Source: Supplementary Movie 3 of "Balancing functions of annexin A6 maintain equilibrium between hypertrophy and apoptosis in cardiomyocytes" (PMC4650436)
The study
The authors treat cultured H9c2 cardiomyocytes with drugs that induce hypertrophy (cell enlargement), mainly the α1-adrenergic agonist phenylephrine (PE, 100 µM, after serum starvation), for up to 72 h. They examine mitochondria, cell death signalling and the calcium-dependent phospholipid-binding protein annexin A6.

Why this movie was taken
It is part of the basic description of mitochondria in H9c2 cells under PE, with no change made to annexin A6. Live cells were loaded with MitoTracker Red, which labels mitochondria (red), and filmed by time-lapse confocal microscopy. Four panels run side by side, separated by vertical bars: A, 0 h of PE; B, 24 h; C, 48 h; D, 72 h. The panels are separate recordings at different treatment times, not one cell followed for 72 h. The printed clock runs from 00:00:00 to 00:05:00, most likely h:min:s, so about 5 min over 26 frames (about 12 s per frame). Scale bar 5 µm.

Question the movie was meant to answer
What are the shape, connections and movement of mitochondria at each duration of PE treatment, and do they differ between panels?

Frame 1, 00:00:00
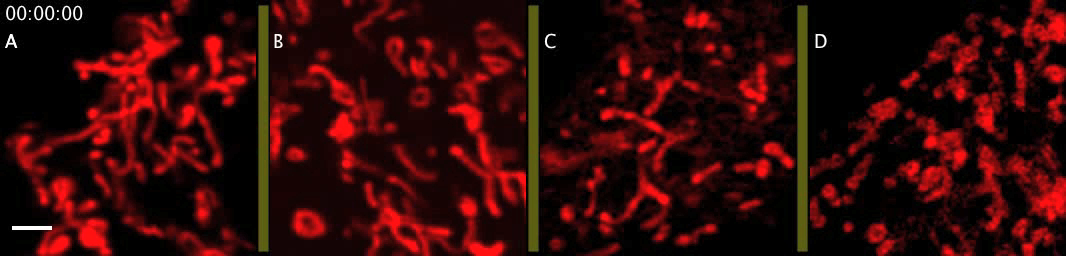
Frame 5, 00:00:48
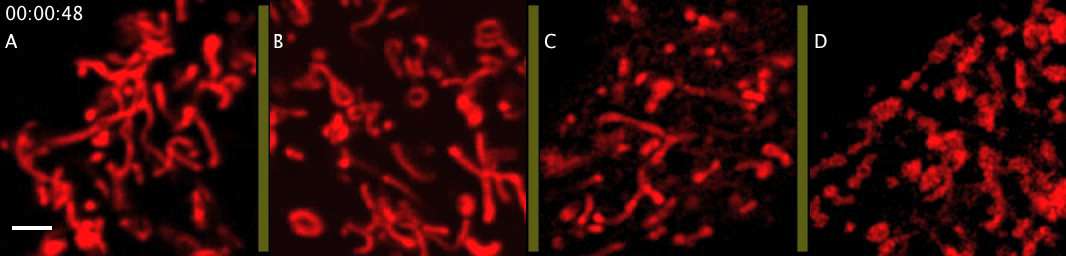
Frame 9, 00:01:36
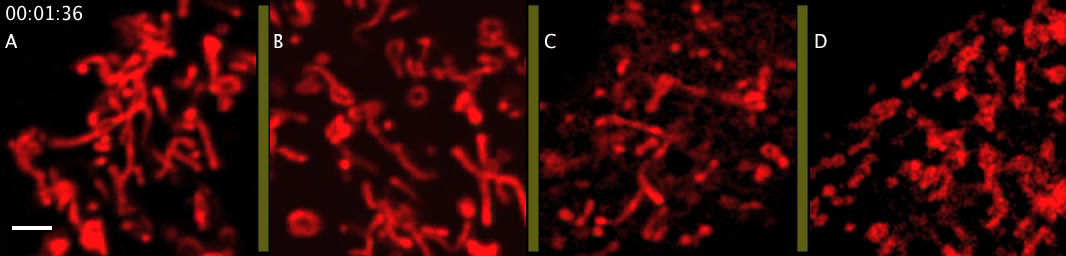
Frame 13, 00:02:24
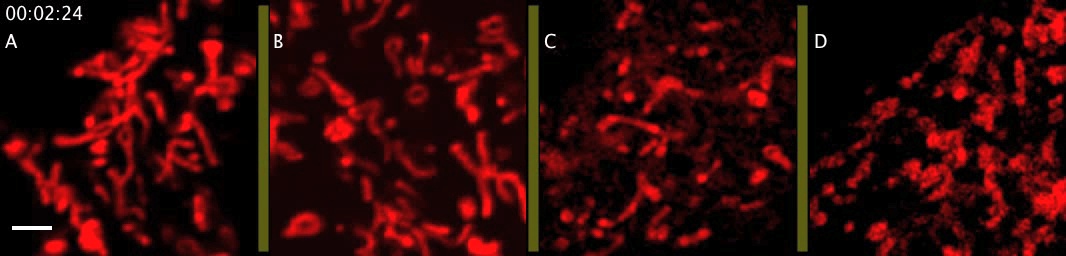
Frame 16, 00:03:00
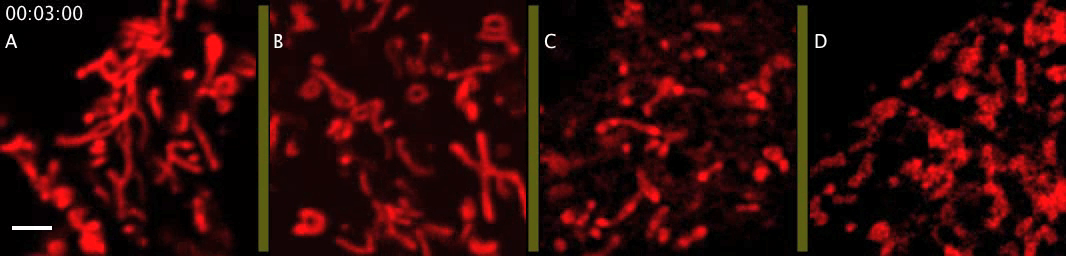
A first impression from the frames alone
A thin, dim mitochondrial bridge of about 10 µm is lost and restored along nearly the same path. Seen: from frame 2 a connection thinner and dimmer than ordinary tubules spans most of the gap. Its middle fades to near background around frame 16, leaving a stub. It returns along nearly the same line by about frames 18-20 and persists to frame 26. Known: kinesin can draw out thin mitochondrial tubules that also retract, and thin mitochondrial nanotunnels have been described in cardiac cells. Inference: this may be a nanotunnel-like link re-extended along one microtubule, or one continuous tubule dipping out of focus. If real, the 48 h cell can restore long connections despite apparent fragmentation elsewhere.

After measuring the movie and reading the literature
Dim mitochondrial link fades briefly and reappears
In one cell treated with phenylephrine for 48 hours, a dim link of about 8 µm between two mitochondria fades in its middle, falls to background in one frame out of 26 and then reappears along nearly the same line, and the movie cannot show whether it broke, thinned or only left the plane of focus.

The first reader described a thin, dim bridge of about 10 µm that is lost and restored in the cell treated with phenylephrine for 48 h. The test that could decide the cause, a z-stack, does not exist, and the one proxy I could run went against my leading reading, so the cause stays open.

What is seen is one link in one cell. It runs between a club-shaped mitochondrion and a bright cluster about 8 µm away (scale). Its weakest point is brighter than all 45 matched background corridors in 24 of 26 frames and than 98% of them in frame 15. It dims over frames 8-14, is weak in frames 15-17, and reaches the background range in frame 16 only. It is back by frame 18, within about half a micrometre of its earlier line.

Three parts of the description need correction. The loss to background covers one frame and about 1.8 µm, not the whole link. The link is dimmer than ordinary tubules but not measurably thinner; widths are set by blur of about 1 µm. It therefore cannot be called a nanotunnel, a term used for structures of 90-210 nm. The length is nearer 8 µm.

Three causes remain. A dim continuous tubule that partly leaves the optical slice is my narrow favourite (about 45%), because stub and middle dim together, no retracting tip is seen and the line is unchanged. Against it, the link did not widen as it dimmed (rho -0.21, p = 0.31), the stub did not widen either, and the diffuse segment near the cluster was just as wide before the gap. The panel as a whole kept its focus, and the Methods mention projected stacks, which would make a focus dip unlikely if they apply to this movie. A real break and rejoining (about 27%) and local thinning or dye loss (about 22%) fit the unchanged width, but neither has direct evidence. No microtubule, motor or matrix exchange was imaged.

The other three mitochondrial movies are too coarse to test repetition. One-frame dark spots also occur in panels A, B and C.

The source paper uses Movie 3 for overall loss of tubules, motility and connectivity. Figures 3, 5, 6 and 8, Supplementary Figure 1 and the legends show no such link. The nearest opened papers describe kinesin-driven tubules that extend and retract and fission followed by fusion within tens of seconds. Only the setting would be new, so interest is low. A z-stack series with photoactivated matrix label would decide.

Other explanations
(1) Real break then rejoining, or tubule retraction then re-extension: about 0.27. For: middle at background in frame 16; no widening. Against: 1 frame of 26; no retraction of the stub seen; no advancing front resolved at 12 s sampling; sub-detection continuity not excluded. (2) Local thinning or loss of dye without a break: about 0.22. For: amplitude and integrated signal fall with width unchanged, in stub and middle; the paper reports lower membrane potential under phenylephrine. Against: club and cluster stay bright; real diameter is below the blur. (3) Two dim mitochondria whose ends overlap and drift apart and together: about 0.06. Against: one continuous ridge in frames 18-26. Global focus jump, bleaching or splice as sole cause: not supported, though histogram-matching bleach correction was applied to time stacks by the Methods and compression smooths dim signal.

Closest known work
Nearest: PMC7478960 (passages opened): KIF5B-driven dynamic tubulation, thin tubules rapidly extended and retracted along microtubules, by super-resolution; the same kind of event if ours is a real re-extension, but resolved and with motor evidence. PMC3359327 (opened): fission followed by fusion within tens of seconds is the commonest paired pattern in HeLa and MEF cells (0.41 in intact HeLa); covers break-and-rejoin in general, not along a long link. PMC10998583 (passage opened): a tail-like thin tubule divides or is retrieved in COS-7. PMC10215794 (review passages opened): extensions extend and retract; cardiomyocyte nanotunnels are 90-210 nm wide, up to 30 µm long, and increased by calcium dysregulation; our width is blur-limited so the class cannot be set. PMC9725753 (abstract in search only): fission and fusion share ER-contact nodes. Left as new: only the setting (one phenylephrine-treated H9c2 cell, same-line return), and only if a real break is proven.

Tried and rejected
Free best-path tracing: decoy paths caught other mitochondria, replaced by a fixed corridor with 45 decoys. My first use of the broad cluster-end segment as evidence for defocus: rejected, because it was equally broad before the gap; single fits there are unstable (frame 4 failed). Width-rises-as-signal-falls test for defocus: negative, without a synthetic or z-stack positive control. Per-pixel width: no support for 'thinner'. Global focus, brightness and repeated-frame checks: negative. One-frame dark-spot search: too many other spots for a clean base rate. Other movies: too coarse. First script failed on an import.

